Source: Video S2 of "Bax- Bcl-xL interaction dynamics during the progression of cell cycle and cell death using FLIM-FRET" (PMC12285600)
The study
The authors build stable U251-MG human glioblastoma lines expressing fluorescently tagged Bax (pro-apoptotic) and/or Bcl-xL (anti-apoptotic), together with FUCCI-type cell cycle probes, to follow these proteins, the cell cycle and cell death in live cells.

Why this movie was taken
It is part of the characterisation of the reporter lines. The cells stably express YFP Bcl-xL alone (no tagged Bax) plus mKO2-hCdt1(30/120), a reporter of G1 and the G1/S transition. No drug is mentioned for it. Left: YFP Bcl-xL (yellow). Middle: mKO2-hCdt1 (red). Right: both merged with what appears to be a transmitted-light image. The printed clock (h:min:s) runs from about 0:01 to 48:01; 97 frames, so about 30 min apart. Scale bar 50 µm.

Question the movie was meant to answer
How do the cell cycle reporter signal and the behaviour of individual YFP Bcl-xL cells change, if at all, over two days?

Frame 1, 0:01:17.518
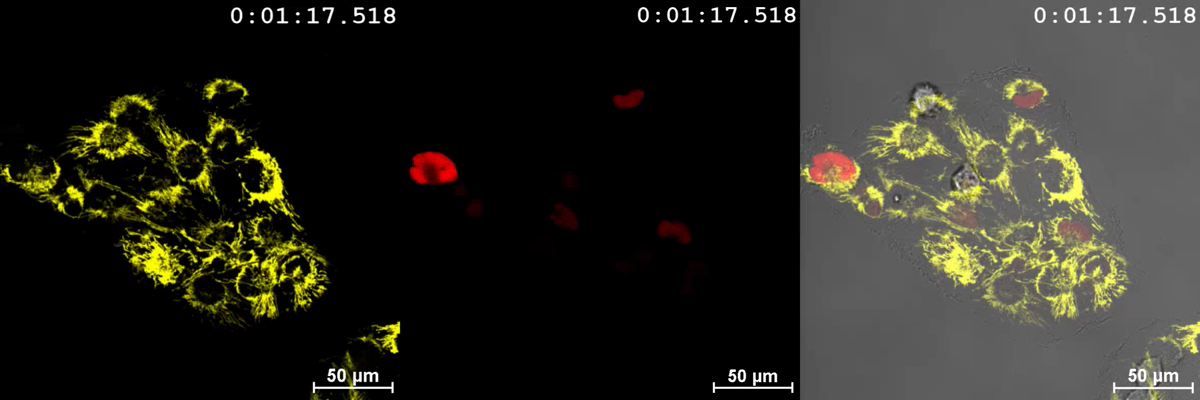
These glioblastoma cells carry extra copies of a survival protein, and most look healthy and attached. Bcl-xL anchors by its C-terminal tail, mainly in the outer mitochondrial membrane, where it restrains Bax and related proteins from permeabilising the membrane and releasing cytochrome c. Here YFP Bcl-xL marks threads packed around dark nuclei and fanning toward the cell edges, as expected of an intact, mostly elongated mitochondrial network. Its brightness varies between neighbours, probably reflecting differences in expression and mitochondrial density as well as focal height.

The second reporter, mKO2-hCdt1(30/120), builds up in G1 nuclei and is destroyed once S phase begins, when SCF-Skp2 ubiquitinates it. One nucleus at the island's edge is strongly positive, a few are faint and most are dark. The cells are therefore unsynchronised: the bright one is probably well into G1, while faint ones could be early in G1, losing the probe at G1/S, or expressing it weakly. Dark nuclei fit S, G2 or M, but without an S/G2/M marker, silenced reporter remains possible.

Two rounded, refractile bodies with little YFP signal are probably dead cells or debris, although a mitotic cell above the focal plane could look similar. With no drug mentioned, the film tests whether this line keeps cycling and surviving for two days.

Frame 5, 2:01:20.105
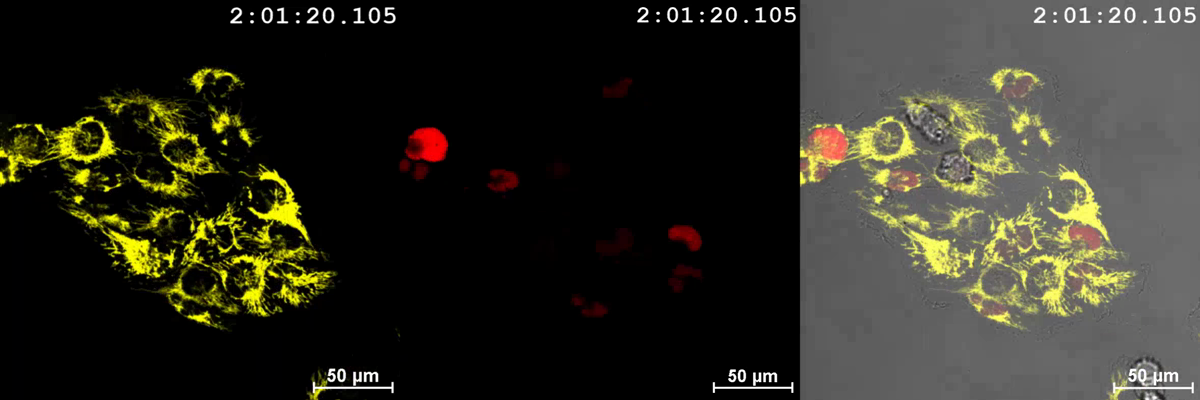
These cells keep cycling out of step, and several are moving further into G1. mKO2-hCdt1 rises steadily over two hours in a nucleus near the island's centre, in another on its right flank with a weaker neighbour, and in one at the lower margin. This favours early G1 for these formerly faint or dark nuclei: SCF-Skp2 is probably still inactive, so newly made probe accumulates. The top cell instead fades gradually, probably as it enters S phase and degrades the probe, although a focus shift could contribute. The brightest nucleus stays high, fitting continued G1.

YFP Bcl-xL still marks threads that reorganise as the cells crawl and change shape, with no collapse into fragments or spread through the cytosol, so mitochondria look intact. The two refractile bodies have become more granular and have neither divided nor respread, so dead cells or blebbing, loosely attached ones are likelier than early mitosis. At the lower right, an mKO2-negative cell draws in its YFP-positive cytoplasm by 1 h, is a smooth sphere at 1.5 h and is smaller and granular at 2 h. That sequence fits mitotic rounding, although death remains possible until daughters are seen.

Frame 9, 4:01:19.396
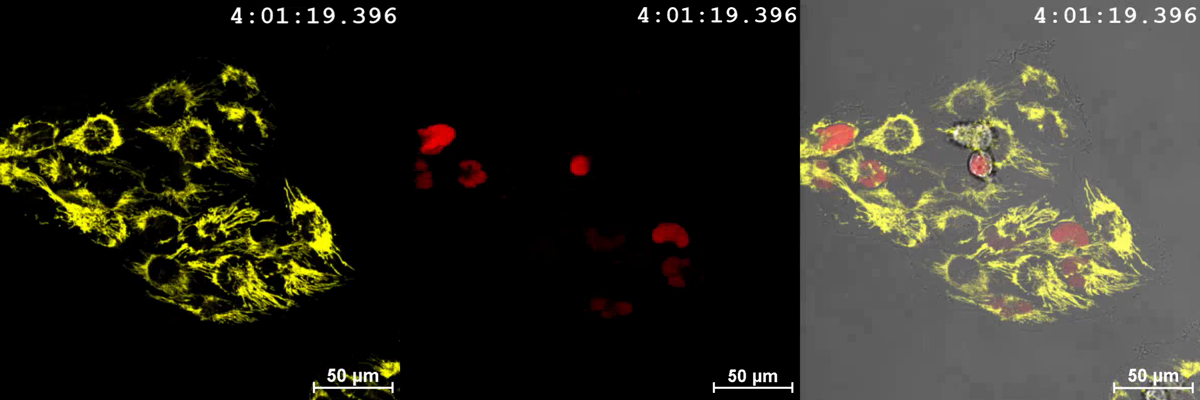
The top cell has probably entered S phase: its mKO2-hCdt1 is essentially gone by about 3 h, while its YFP Bcl-xL threads remain visible. That makes a focus shift less likely than probe degradation. The other positive nuclei stay lit, consistent with continuing G1, and no cell visibly divides in the main island.

A compact mKO2 signal brightens abruptly at 4 h inside a refractile body in the upper island, after only a faint trace there. This sudden rise is unlike the gradual G1 accumulation elsewhere, so it is probably a change of height rather than synthesis. A rounded G1 cell settling into focus would explain it, as would a condensed dead nucleus or autofluorescence.

The strongly YFP-positive cell on the right flank crawls outward along the island's margin; its mitochondria bunch around the nucleus, then fan into long threads, so the network is being remodelled with cell shape rather than collapsing. At the lower right, the rounded cell flattens from 2.5 h and YFP-positive threads return, which favours a completed division over death, although cleavage itself was not resolved.

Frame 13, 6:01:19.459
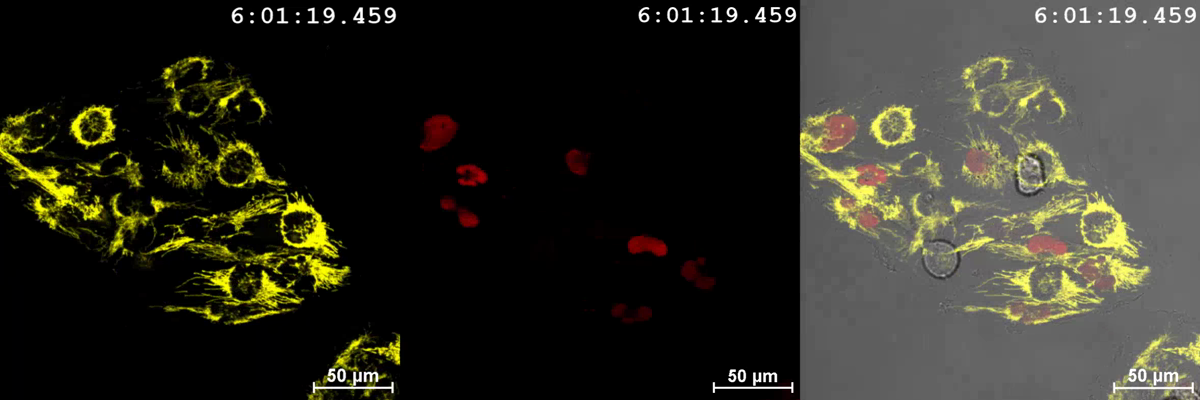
The compact mKO2-hCdt1 signal in the refractile body almost certainly belongs to a living G1 cell: by 4.5 h it slips out from the body, widens, and by 5 h lies in a spread cell whose YFP Bcl-xL threads radiate from one side. The cell either crept from beneath other material or was rounded and respread, which explains the abrupt appearance. Its later dimming may reflect nuclear flattening or early probe loss.

A weakly positive nucleus beside the bright right-flank one fades over two hours, probably at G1/S, when SCF-Skp2 removes the probe. The brightest upper-left nucleus also dims but remains positive.

One mKO2-negative cell withdraws its extensions and gathers its mitochondria into a ring. Retraction during migration or preparation for mitosis could do this; it has not divided. A second such cell at the island's lower edge goes further: it carries a closed mitochondrial ring until 5.5 h, then is gone at 6 h, when a smooth refractile sphere about its size lies close by. It has probably rounded for mitosis. Bcl-xL remains on threads in attached cells, with no sign of mitochondrial collapse.

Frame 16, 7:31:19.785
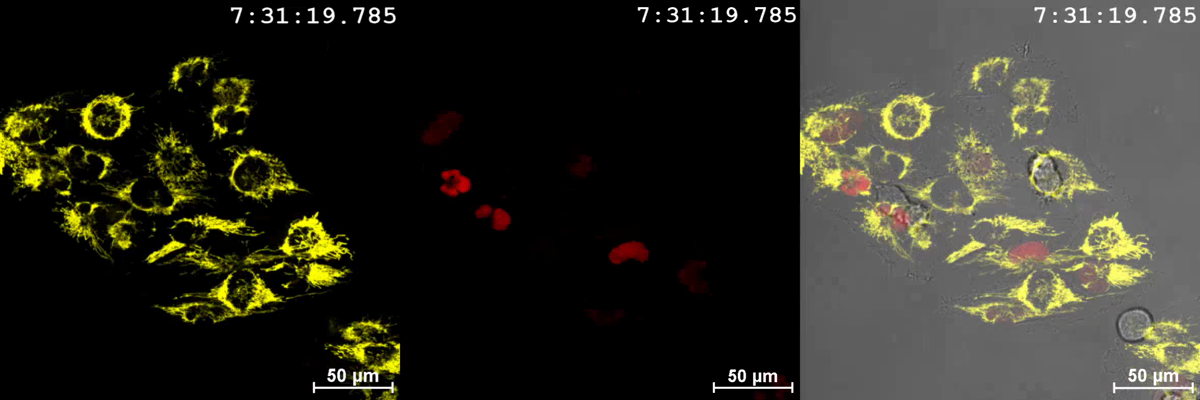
Two mKO2-negative cells pass through mitosis while their neighbours separate further in the cycle. The sphere at the lower island carries dispersed YFP Bcl-xL at 6.5 h, becomes two bodies at 7 h and is flattening beside new YFP-positive threads by 7.5 h, so it very probably divided and its daughters are reattaching. At the lower right, an attached cell draws in at 7 h and is a smooth sphere by 7.5 h.

Elsewhere some cells appear to be leaving G1 while others hold there. mKO2-hCdt1 falls stepwise in the upper-left nucleus, the spread cell near the upper refractile body and the lower-margin cell, which is now barely positive. Two multilobed nuclei on the left and the bright central one stay strong over the same period, so general bleaching or loss of focus is unlikely to explain the losses. SCF-Skp2 is probably clearing the probe at G1/S, although nuclear flattening could contribute.

The mKO2-negative upper-left cell with ringed mitochondria neither rounds up fully nor divides yet; its ring widens and fine threads extend outward again, which could be transient retraction or a pause before mitosis.

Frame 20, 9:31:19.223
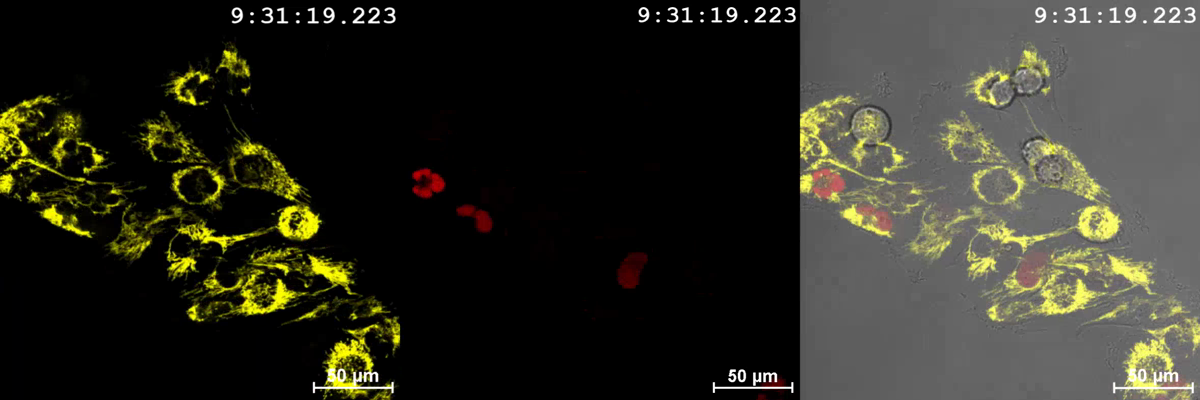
Cells at the top and lower right complete division as others finish G1 or round up. The lower-right sphere splits into two bodies at 8 h, and YFP-positive threads fill the site by 9 h. At the top, an attached, mKO2-negative cell rounds at 8 h, is a sphere at 8.5 h and shows a cleavage furrow at 9 h; by 9.5 h it is a touching pair, so this is cytokinesis.

The upper-left cell with ringed mitochondria keeps its attachment until 8.5 h, then rounds by 9 h into a smooth refractile sphere that still carries YFP Bcl-xL. Its dim signal probably means it has risen above the focal plane. By 9.5 h the strongly YFP-positive right-flank cell also draws into a compact ball packed with mitochondria; it too lacks mKO2. Mitotic rounding fits both, but neither has divided yet.

mKO2-hCdt1 fades out in the upper-left, lower-margin and weaker right-flank nuclei, probably by SCF-Skp2 degradation at G1/S. The multilobed left nuclei persist, though one dims and recovers, so brief dips alone cannot mark S-phase entry.

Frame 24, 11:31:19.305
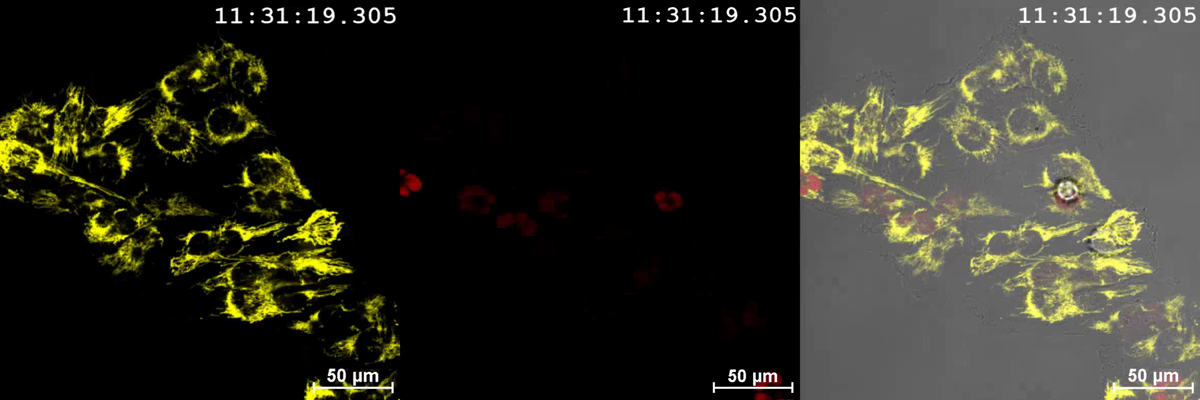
Two more cells have very probably completed mitosis, and the line keeps dividing despite its extra Bcl-xL. The upper-left sphere stays round until 10 h, then turns granular and gives two adjacent YFP-bright bodies by 11 h. The right-flank ball resolves into a touching pair at the same time. By 11.5 h both sites hold attached cells with fanned mitochondrial threads, so rounding was division, not death. The top pair from about 9 h also flattens into spread cells by 11.5 h. Daughters inherit a Bcl-xL-bearing network that spreads out as they readhere.

The bright central mKO2-hCdt1 nucleus fades steadily to almost nothing, probably at G1/S. Two ring-shaped nuclei on the left become detectable at about 10 h and then brighten; they lie where the cell that divided at 7 h respread, so they are probably its daughters entering early G1 some 3 h after mitosis. A third appears within an hour beneath the refractile body on the upper-right cell, beside a new patch of YFP-positive threads. That is too abrupt for synthesis alone; a G1 cell probably re-attached or came into focus there.

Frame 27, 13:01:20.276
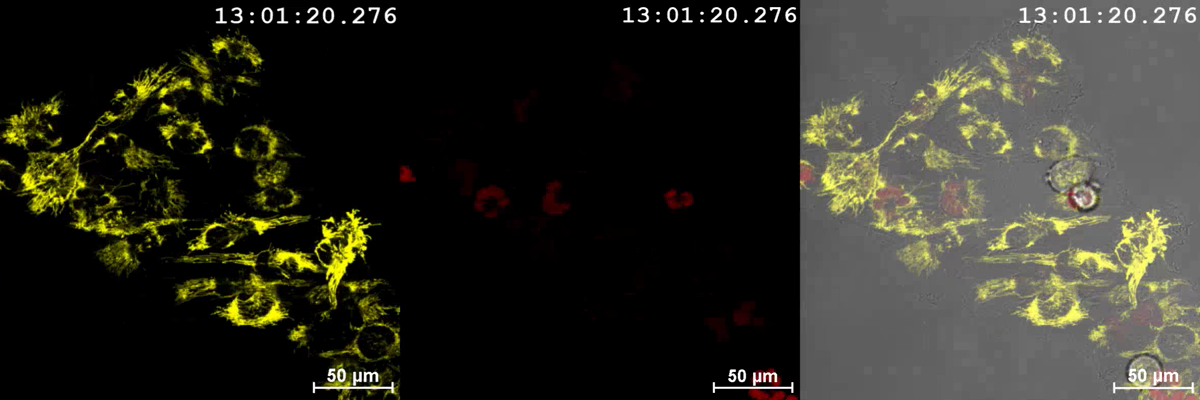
Two more mKO2-negative cells have probably entered mitosis. The upper-right cell keeps its fan of mitochondria until 12 h, draws in by 12.5 h and becomes a refractile sphere with dispersed YFP Bcl-xL at 13 h. It lies beside the older refractile body, and the neighbouring mKO2-positive nucleus is a separate cell. A lower-right cell rounds within the last half hour. Neither has divided, so detachment or early death remains possible.

Elsewhere the cycle continues out of phase. The lower multilobed left nucleus fades by 12.5 h, probably as SCF-Skp2 clears mKO2-hCdt1 at G1/S, while its right-hand neighbour brightens. Faint signal also builds where the upper-left and top cells divided, about 1 to 3 h after those mitoses, and in two lower-right nuclei. That fits recent daughters entering G1. The strongly YFP-positive right-flank cell, probably a daughter, spreads with coarse, branched mitochondria but shows no clear mKO2 yet; probe synthesis and maturation take time.

On the left, a mitochondrial cable withdraws as its cell compacts, then threads fan out and enter a slender process toward the upper cells. Microtubule-based transport probably drives this, with no sign of mitochondrial collapse.

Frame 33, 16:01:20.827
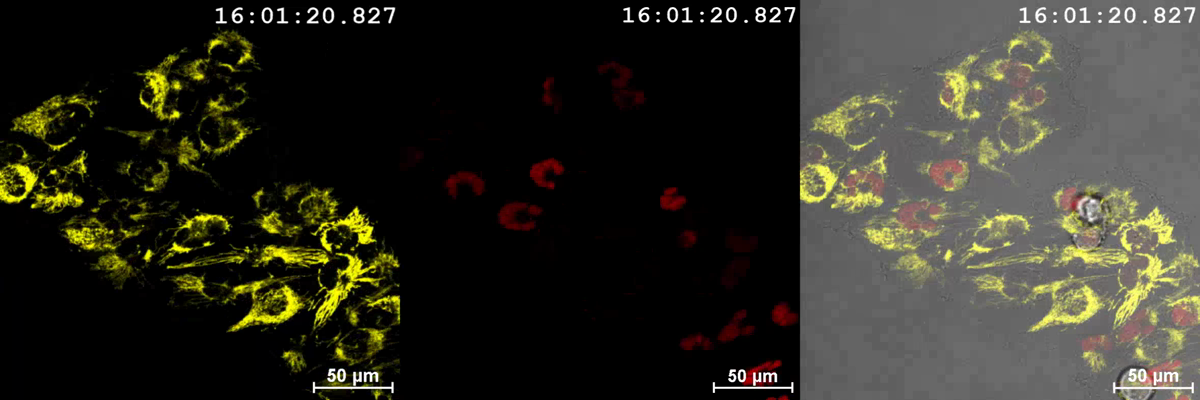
Recent daughters are advancing in G1 while a second wave of mitosis runs its course. The strongly YFP-positive right-flank cells separate into two by 14.5 h, each with its own mitochondrial network. mKO2-hCdt1 is just detectable there from about 13.5 h, roughly 2.5 h after their division, and builds in both by 16 h, as expected when SCF-Skp2 is low and new probe accumulates. Two or three upper nuclei and one on the left rise gradually too.

The sphere beside the older refractile body stays round until 14.5 h, resolves into a pair by 15 h, then gives way to spread cells with YFP Bcl-xL threads, so it very probably divided. Its upper neighbour rounds at 14 h and fades from focus. By 15.5 h an irregular granular cluster occupies its place, and at 16 h one granular body remains close to new YFP-positive cytoplasm. Late division with blebbing daughters or blebbing death could both give this. A compact mKO2 signal below lies within the older refractile body and could be a dead nucleus or a rounded G1 cell.

The lower-right sphere remains round after 3 h, longer than the other divisions, so mitotic delay or death is possible.

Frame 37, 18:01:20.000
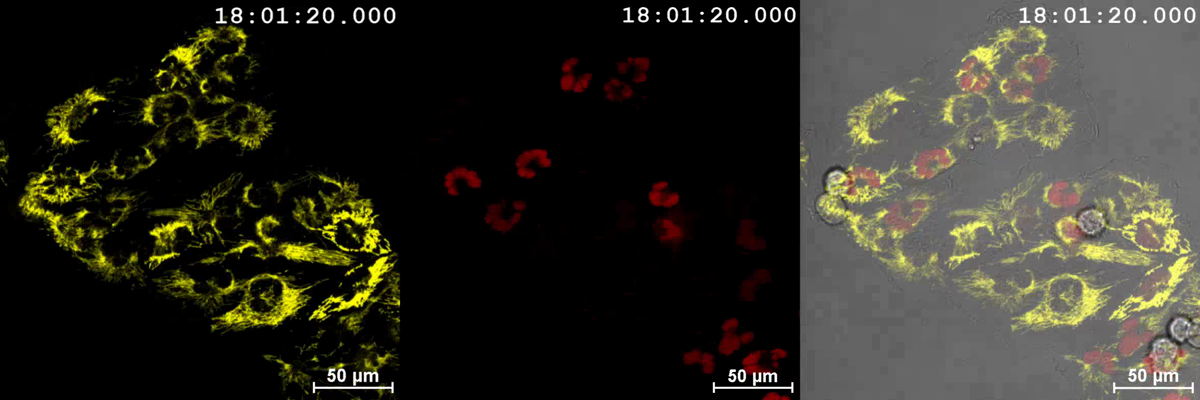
The line keeps proliferating: another mKO2-negative cell has very probably divided, while recent daughters move deeper into G1. The strongly YFP-positive cell at the left edge holds its mitochondria in a ring at 16 h, rounds by 16.5 h and becomes two touching bodies at 18 h. Its blurred YFP Bcl-xL while round fits mitochondria lifted above focus; neither daughter has yet respread.

mKO2-hCdt1 climbs steadily in the upper nuclei and more slowly in both right-flank daughters, as new probe accumulates while SCF-Skp2 is probably still low. The compact signal beneath the upper-right refractile body widens and brightens into a nucleus-sized one, favouring a spreading G1 cell over the dead body I considered. One left nucleus dims while its neighbours stay bright, perhaps approaching G1/S.

At the lower right, a second sphere appears by 16.5 h. Bodies there become granular and clustered by 18 h, so division and blebbing death both remain possible. Attached cells keep threadlike mitochondria.

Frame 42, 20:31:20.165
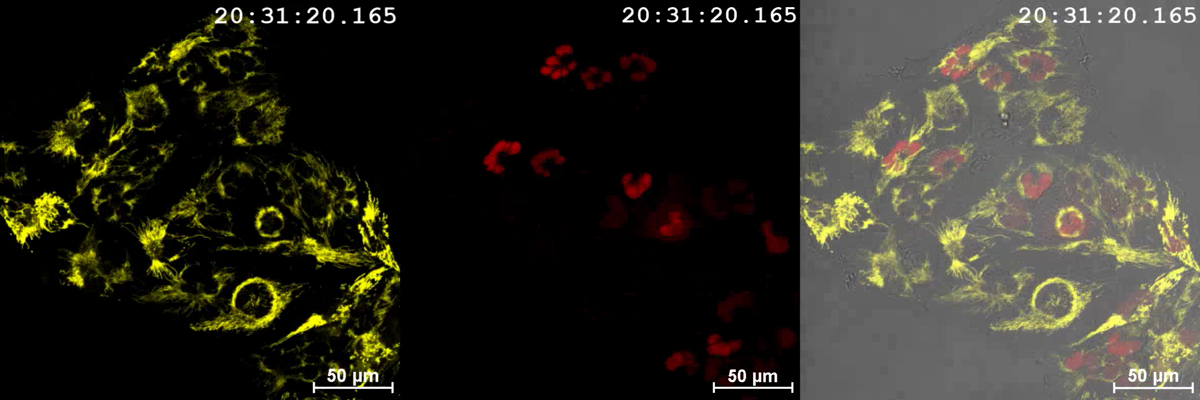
The left-edge cell has completed division: its YFP-bright bodies flatten from 19 h, and by 20.5 h two adjacent cells carry branched, Bcl-xL-bearing networks. They still lack clear mKO2-hCdt1, as expected so soon after mitosis. Several nuclei around the upper-right divisions of about 15 to 16 h show probe from about 18 h and brighten by 20.5 h, a lag of roughly 2 to 3 h like that of the right-flank daughters. The granular refractile body there flattens at 19 to 19.5 h and leaves YFP-positive threads and faint nuclei in its place, which favours a respreading cell over debris.

The lower left nucleus fades to nothing while bright nuclei nearby persist, probably as SCF-Skp2 clears the probe at G1/S. The upper three hold steady in G1.

Two cells carry closed mitochondrial rings. The large lower one lacks mKO2 and resembles the first ringed cell before it rounded, so it may be approaching mitosis. The smaller one encircles the compact mKO2-positive nucleus that emerged beneath the refractile body; it is a G1 cell that has only just spread.

The lower-right spheres flatten and disappear by 20 h as YFP-positive threads fill in there, which favours division and respreading over blebbing death.

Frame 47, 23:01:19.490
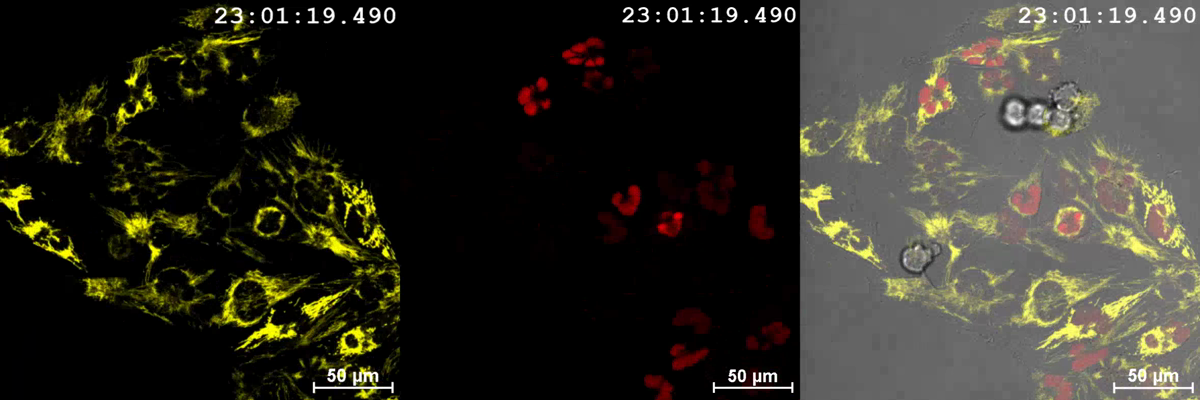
Three more mKO2-negative cells have rounded up, consistent with continuing mitosis. One of the upper cells becomes a smooth sphere at 21 h and a touching pair by 22.5 h, so it probably reached cytokinesis in about 1.5 h. Its neighbour rounds at 22 h and turns granular and clustered by 23 h. The lower-left cell first draws its mitochondria into a ring, then lifts from focus as a sphere by 22 h and becomes lobed at 23 h. Cortical blebbing during division could explain both outlines, but blebbing death remains possible until daughters respread.

mKO2-hCdt1 fades in the right-hand upper nucleus and one left nucleus while nearby ones stay bright, probably marking G1/S. Both right-flank daughters brighten further into G1. The left-edge daughters crawl apart and elongate with intact networks, but still lack clear probe about 5 h after division, so that lag varies or expression differs.

At the lower right, where rounded cells flattened at about 20 h, a strongly YFP-positive cell encloses separate mKO2-positive bodies from about 22 h. A faulty mitosis may have left it with micronuclei or several nuclei. The large lower ringed cell stays attached and its mitochondria fan outward again, so a ring alone does not predict imminent mitosis.

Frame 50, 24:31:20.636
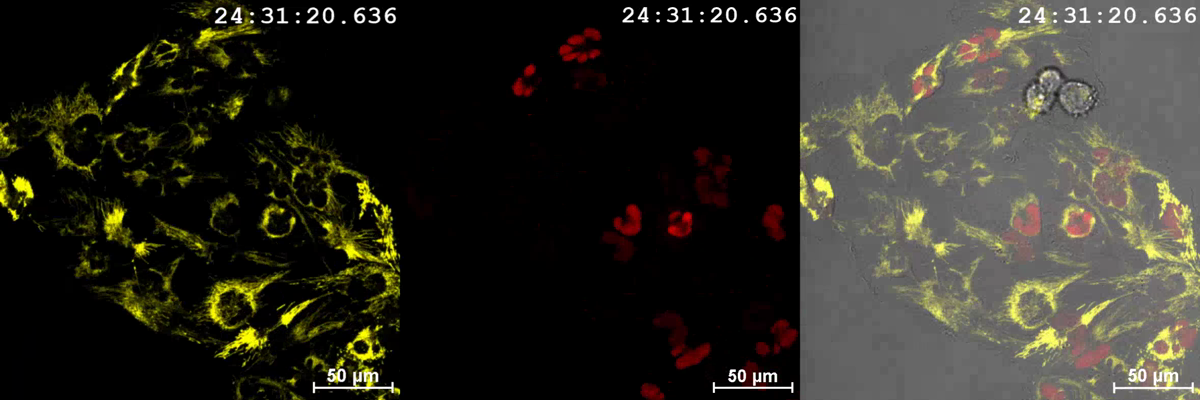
The lower-left cell has very probably divided, which resolves my doubt about blebbing death. Its lobed sphere flattens by 23.5 h, and by 24 h two adjoining areas of thread-like YFP Bcl-xL occupy the site, as expected of respreading daughters with intact mitochondria.

Near the upper refractile cluster, an attached, mKO2-negative cell keeps its network until 24 h, then becomes a large sphere with its YFP blurred at 24.5 h. This is probably mitotic rounding. The neighbouring bodies partly flatten beside YFP-positive threads, but whether all the earlier dividing cells survived remains unclear.

A left-edge daughter shortens, gathers its mitochondria around its nucleus and crawls outward without becoming refractile, so migration-linked contraction fits better than another division. A very faint mKO2-hCdt1 signal appears there from 24 h, about 6 h after mitosis, suggesting late probe accumulation rather than complete silencing. Most other positive nuclei persist, consistent with prolonged G1, although the upper-left one dims slightly.

